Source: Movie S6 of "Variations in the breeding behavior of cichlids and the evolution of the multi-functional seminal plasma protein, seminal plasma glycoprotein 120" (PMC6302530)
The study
The authors compare cichlid fishes that differ in where and how eggs are fertilized, and test what the seminal plasma glycoprotein SPP120 and its separate domains do to sperm, using recombinant proteins made in E. coli.

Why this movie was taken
It belongs to the functional tests of recombinant SPP120. Spermatozoa (most likely Mozambique tilapia, Oreochromis mossambicus, the species named for the related motility assay) are mixed with full-length SPP120 (FullSPP). In the assay described, sperm are suspended in calcium-free solution with 30 µg/ml of the protein, then CaCl2 is added to about 10 mM to activate motility. Single panel, dark-field illumination, no fluorescent marker: sperm appear bright on a dark background. White arrows and the text at right were added by the authors; the arrows mark places they point out. No clock or scale bar is visible; frame interval, and time since protein or calcium was added, are not stated.

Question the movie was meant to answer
How are sperm arranged, and how do they move, in the presence of full-length SPP120?

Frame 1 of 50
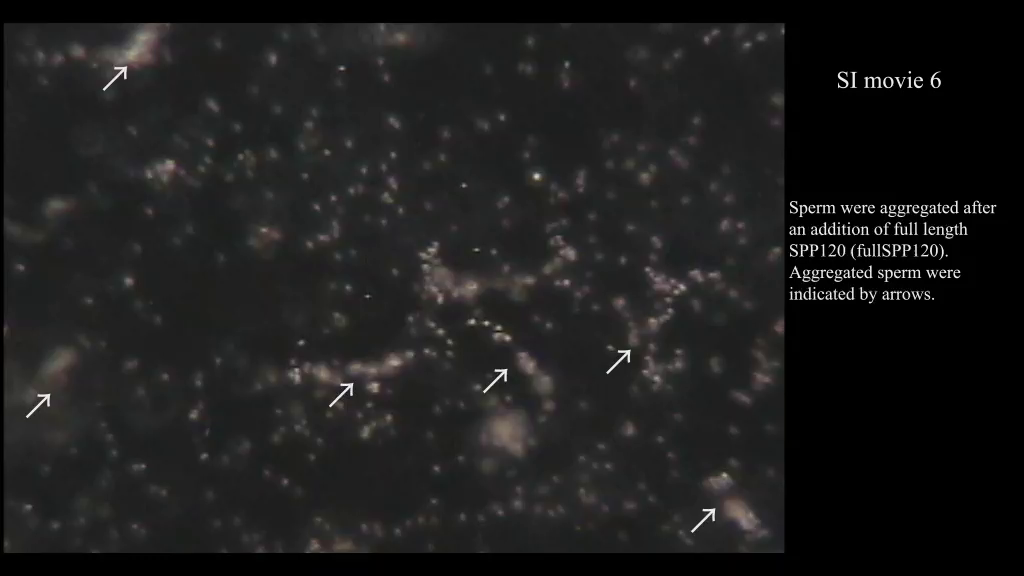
The system is a suspension of fish sperm, probably Mozambique tilapia, each cell a compact head driven by a flagellum. In externally fertilizing fish, sperm generally stay quiescent in seminal plasma until release, when changed osmolality and ions start flagellar beating; in this assay, calcium is the trigger. SPP120 is a seminal plasma glycoprotein, and earlier tilapia work linked it to sperm immobilization and aggregation. It carries a von Willebrand factor D-type domain and a zona pellucida-like domain, both families associated with protein assembly, so SPP120 polymers could plausibly tether neighbouring cells. Because this protein was made in E. coli, it should lack native fish glycans, so any effect would rest mainly on the polypeptide. Holding sperm together might keep ejaculate concentrated near the eggs or in the female's mouth.

The population is already partly aggregated: sperm heads, seen as points of scattered light, line up in bead-like chains and merge into elongated clumps at the arrows, while many single sperm remain dispersed between them. The chains suggest cell-to-cell attachment, although preexisting strands of material could also collect sperm. Blurred masses probably include clumps at other depths. Flagella are not resolved, and one frame cannot tell whether these sperm are swimming, drifting or immobile.

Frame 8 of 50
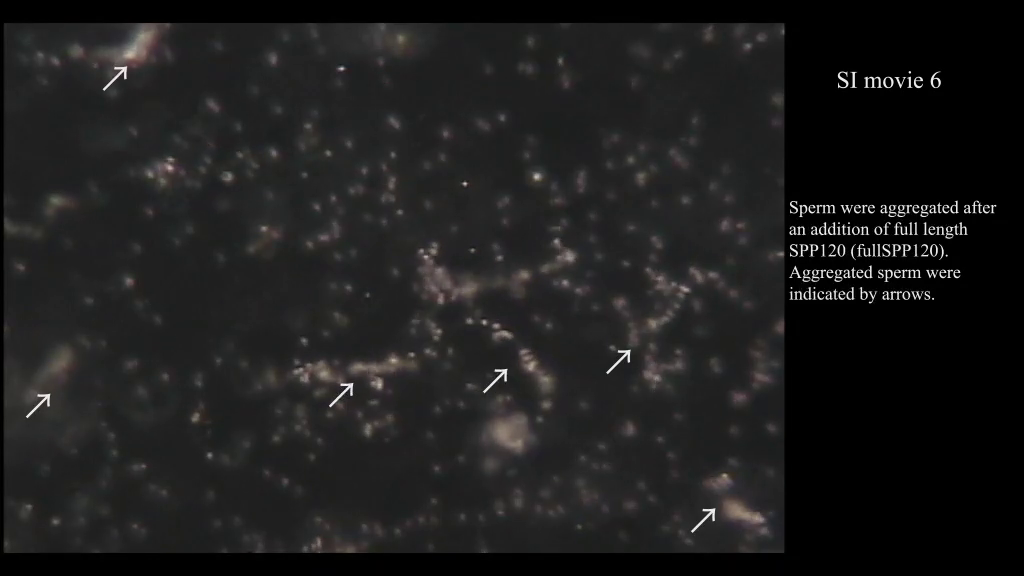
The main aggregates hold together, with no visible recruitment or breakup: the curved chain, the branched cluster beside it and most elongated clumps keep nearly the same outline and position. Sperm within the chains shift only slightly against one another, as expected of cells held by lasting contacts, probably SPP120 bridges or a shared strand of material. The clump at the lower right arrow is the exception: its far end begins to swing while the end nearest the arrow stays put, so linked cells can move together.

Most single sperm stay exactly where they started, but a few do not: one below the curved chain and one near the upper edge of the field each shift by about one to two head-widths. Vigorously swimming fish sperm would be expected to scramble the pattern quickly, although the frame interval is unknown. Tethering into clumps cannot explain stillness in separate cells; SPP120 might also suppress flagellar beating, but sticking to the glass, exhausted motility or absent calcium activation would look the same.

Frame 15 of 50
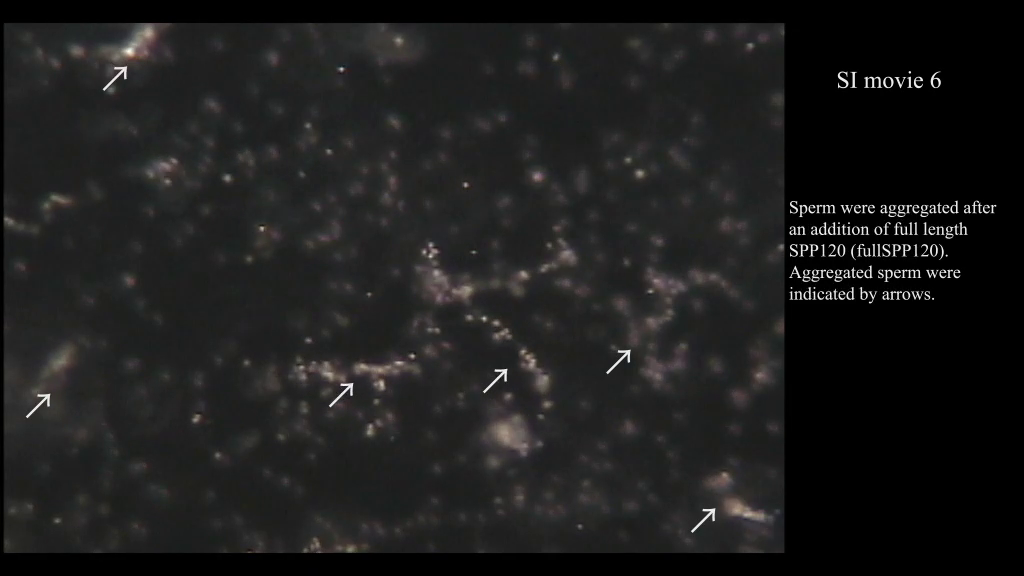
The aggregates persist while a few single sperm start to travel, so motion in this suspension is rare rather than absent. One leaves the edge of a small hazy clump to the left of the branched cluster, shifting about two head-widths; it may be detaching, or may only have overlapped the clump at another depth. The sperm below the curved chain keeps moving, about three head-widths, and a new one appears near the right-hand cluster and moves steadily toward it. Weak swimming or a slow current could carry them. The clump at the lower right arrow keeps swinging as a unit.

A focus shift accounts for most of the other change: heads in the branched cluster's arm become distinct while the cluster at the right-hand arrow blurs, so the groups extend through different depths. Most stationary single sperm blur together with that cluster, without leaving their places. They therefore probably share one layer, as cells settled on or stuck to a glass face would, and surface adhesion becomes a stronger explanation for their stillness. The curved chain keeps its order and bend, which favours lasting attachments over a chance line-up.

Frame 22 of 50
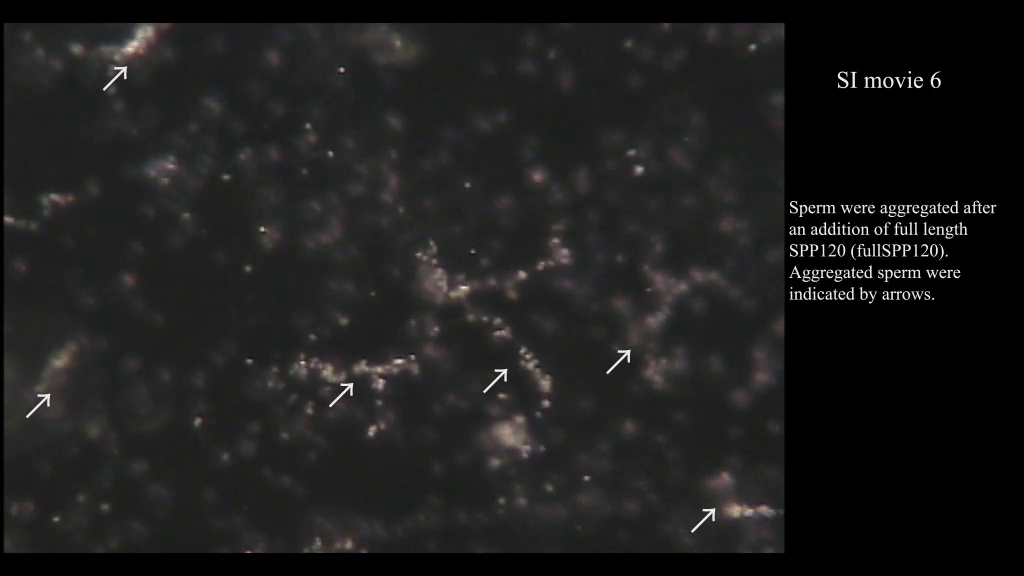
The aggregates remain intact, and the sperm in them behave as tethered material rather than a swarm, while two single sperm now make clear, nearly straight runs. One crosses open fluid to the upper left of the branched cluster, about four head-widths; the other covers about five and reaches the cluster at the right-hand arrow. The one that left the small hazy clump also moves on, more slowly. Steady travel exceeds jostling; it could be weak swimming or flow, since flagella are unresolved and the two fastest head broadly the same way.

The clump at the lower right arrow swings until its row of heads lies level, keeping its order, so it turns as a linked unit. As focus shifts, that clump and the lower edge of the hazy mass below the curved chain resolve into separate points, which supports packed heads over amorphous debris. The curved chain stays only one or two heads wide while nearby groups are bulky. Cells sticky over their whole surface would probably pack into rounder clumps, so the chain hints at attachment through limited sites, or along an unseen strand. No single sperm visibly joins a cluster, so assembly probably happened mostly before filming.

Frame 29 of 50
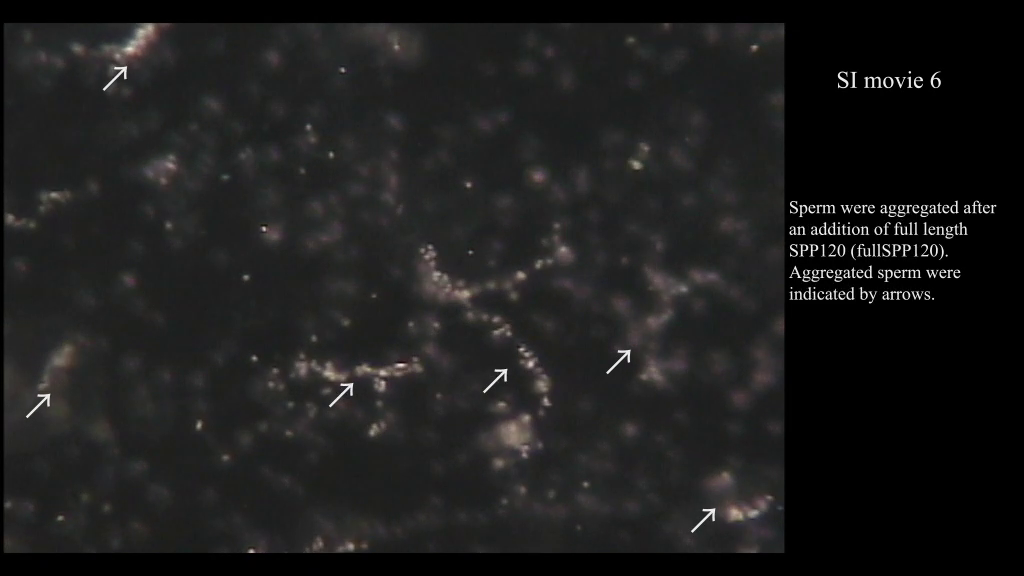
The sperm network holds together, and the curved chain and branched cluster now look like parts of one structure rather than neighbours. A faint line of heads joins the chain's upper end to the cluster's hub. Traces of this link were present at the start of the interval, so it has probably come into focus rather than newly formed, but the gap has also narrowed: the chain's top heads have moved more than a head-width toward the hub since the first frame. A flexible strand drawing in or tilting would do both. Narrow strands meeting at a hub suggest that many sperm contact only a few neighbours, as multivalent SPP120 polymers, or adhesion along shared strands, could produce.

The sperm travelling toward the right-hand cluster crosses its lower branch, about five head-widths, without stopping; it probably passes at another depth, because it is sharper than the cluster. The other straight-running sperm covers about four. The clump at the lower right arrow swings past level, its far end rising, and a small group up and to the right of the network also turns, its smaller member circling the larger in the opposite sense. No sperm visibly joins the network, and none of these motions breaks it.

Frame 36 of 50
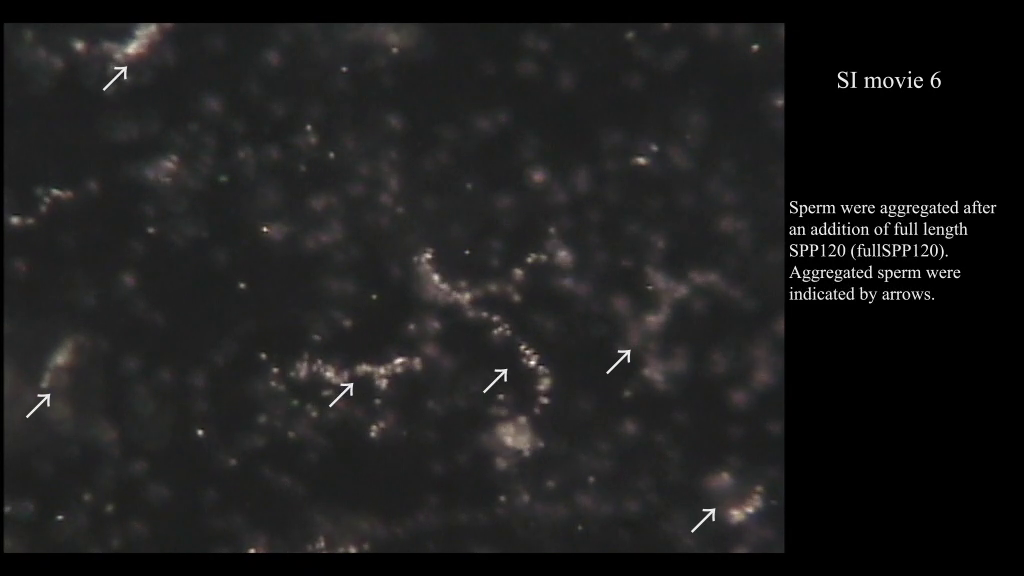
The sperm network remains intact but behaves as a flexible structure, holding its branching pattern while its segments give slightly. Heads in the branched cluster's right arm shift toward the hub, putting a mild kink in the strand without breaking it, and the row joining the curved chain to the hub is easier to trace. Contacts that hold while allowing bends would suit soft polymeric bridges, possibly SPP120, better than rigid packing, though the bridges are unseen.

Free units turn more than the network does. The small group up and to the right keeps rotating, its smaller member passing from above the larger to its upper right at a nearly constant separation, as joined cells would. The clump at the lower right arrow swings the other way, so neither turn is a shift of the whole image; weak beating, local shear or thermal motion could drive them. One single sperm emerges on the far side of the right-hand cluster, uncaptured, and continues about five head-widths; another covers about four to the left of the network, and a third enters from the right edge. The fastest still head broadly the same way, so flow is as possible as weak swimming.

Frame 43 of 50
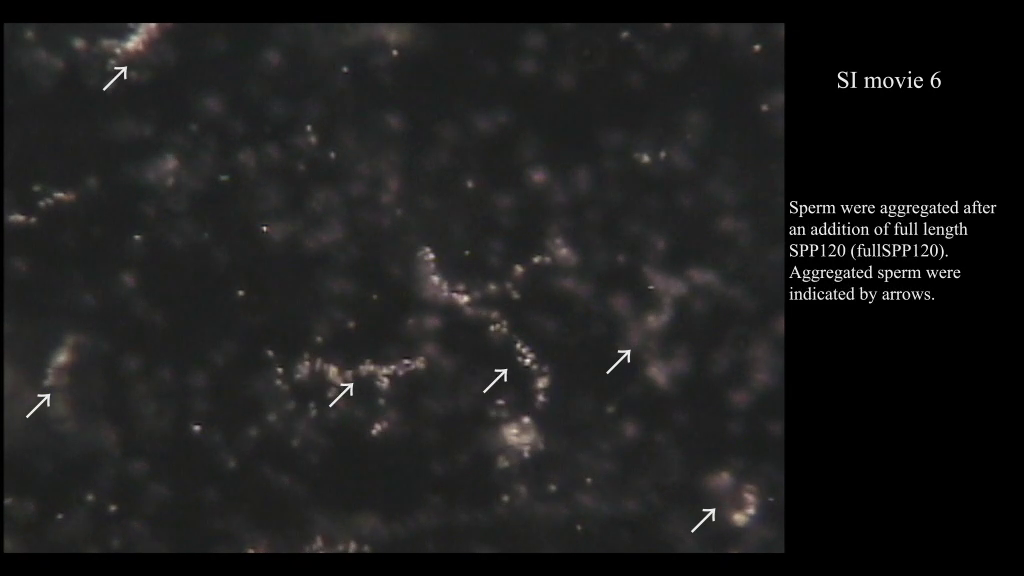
The sperm network keeps its connections: the curved chain, hub and both arms of the branched cluster hold nearly the same positions, so the bonds outlast whatever small forces act on the cells. The right arm neither retracts nor drifts away, and its heads remain traceable from hub to tip. Heads in the mass below the chain and the clump at the left-hand arrow sharpen, again fitting a structure that spans several depths.

The clump at the lower right arrow becomes a steep hook as its far end keeps rising, without visibly shedding cells, and the small group up and to the right continues its opposite turn until its two members lie side by side. Both move as linked units, which shows that contacts survive rotation. Several single sperm keep travelling in steady lines: the one beyond the right-hand cluster covers about five head-widths, and the ones left of the network and at the right edge about three each. Most others stay fixed. The immobility is therefore not universal, and the movers may be sperm that SPP120 has not fully stopped, or passive cells in a current above a settled layer.

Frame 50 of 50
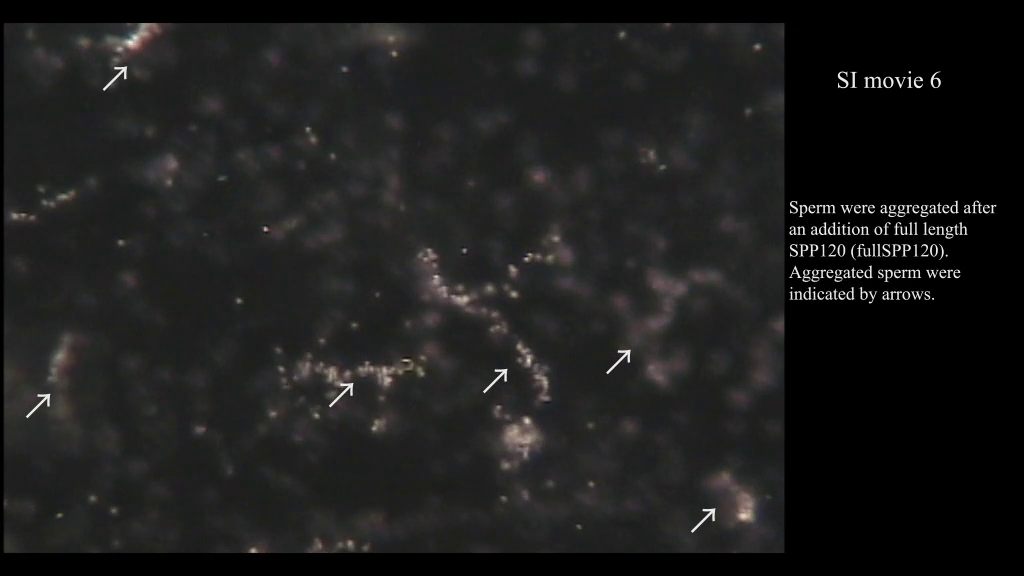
The sperm network ends the movie still assembled: the curved chain, hub and both arms keep their connections, so whatever links these cells holds throughout the recorded period. Heads between the hub and right arm remain traceable, and more sharpen at that arm's tip. The clump at the lower right arrow now stands nearly upright, having swung through roughly 125 degrees since the first frame, and the small group up and to the right has turned about 150 degrees the other way since frame 13. Free aggregates can therefore turn widely without coming apart.

Some single sperm have travelled far: about 25 head-widths for the one that crossed the right-hand cluster, 20 for the one left of the network and 12 for the one that left the small hazy clump. None visibly joins an aggregate, though most may pass at other depths. The bright point just above the hub says little about capture, because it stays equally sharp through the focus shift and may not be a sperm. The movie fits SPP120 acting as a cross-linker while most cells are still, but without matched protein-free and calcium-activated controls it cannot separate that from other adhesion, or tell weak swimming from flow.

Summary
Fish sperm exposed to full-length SPP120 form a tethered, largely passive network, while a few single cells still travel. SPP120 has domain types associated with protein assembly, so its polymers could bridge neighbouring sperm, though no bridges are visible. Aggregates were already present at frame 1, as chains and elongated clumps among many single sperm, so their assembly was not recorded. Through frames 8–22 focus moved through the suspension: most stationary single sperm blurred in place together, as one settled or stuck layer would, while other clumps resolved into heads. By frames 29–36 the curved chain could be traced to the hub of the branched cluster, partly through focus and partly because its upper heads moved toward the hub. Free aggregates turned as units: the lower right clump swung about 125 degrees over the movie, and a small group turned about 150 degrees the opposite way from frame 13. From about frame 12, single sperm made steady, nearly straight runs of up to about 25 head-widths. At frame 50 the main connections remained, and no sperm had visibly joined. Real times are unknown because the frame interval is not stated; at ordinary video rates the movie would last only a few seconds.

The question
The movie answers partly. Arrangement is clear: many sperm lie in chains, branched clusters and compact clumps, while others remain separate. Frame 1 shows both states, frames 29 and 36 best show the chain-and-hub structure, and frame 50 shows its persistence. Movement is mixed: most separate sperm stay fixed, aggregates flex and turn, and a handful of single sperm travel steadily. The fastest head broadly the same way, so weak swimming and local flow cannot be separated, and flagella are unresolved. In the paper's companion movies, sperm swim in many directions before full-length protein is added and with buffer alone, whereas afterwards the clearest motion is a largely common drift. That supports immobilization, but those movies use different optics, and this movie alone cannot show that SPP120 caused aggregation or stillness.

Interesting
First, sperm form chains one or two heads wide as well as compact masses (frames 29–50). This could mean attachment at limited head sites or along unseen strands. The geometry is fairly certain, the mechanism is not. Labelled SPP120 imaged with membrane and flagellar dyes, or electron microscopy, could test it.

Second, some single sperm travel while most do not. SPP120 might stop beating in most cells but not all, or a current might carry free cells above a layer stuck to glass. The motion is certain, its cause is not. High-speed flagellar imaging with passive tracer beads, with and without protein and calcium, would separate these.

Third, two free aggregates turn steadily in opposite senses without shedding cells. Residual beating by tethered sperm could supply the torque, or local shear or thermal motion could. Confidence in the turning is good, although focus adds to the change in outline; confidence in the drive is low. Comparing aggregates of live and killed sperm in still fluid could test it.

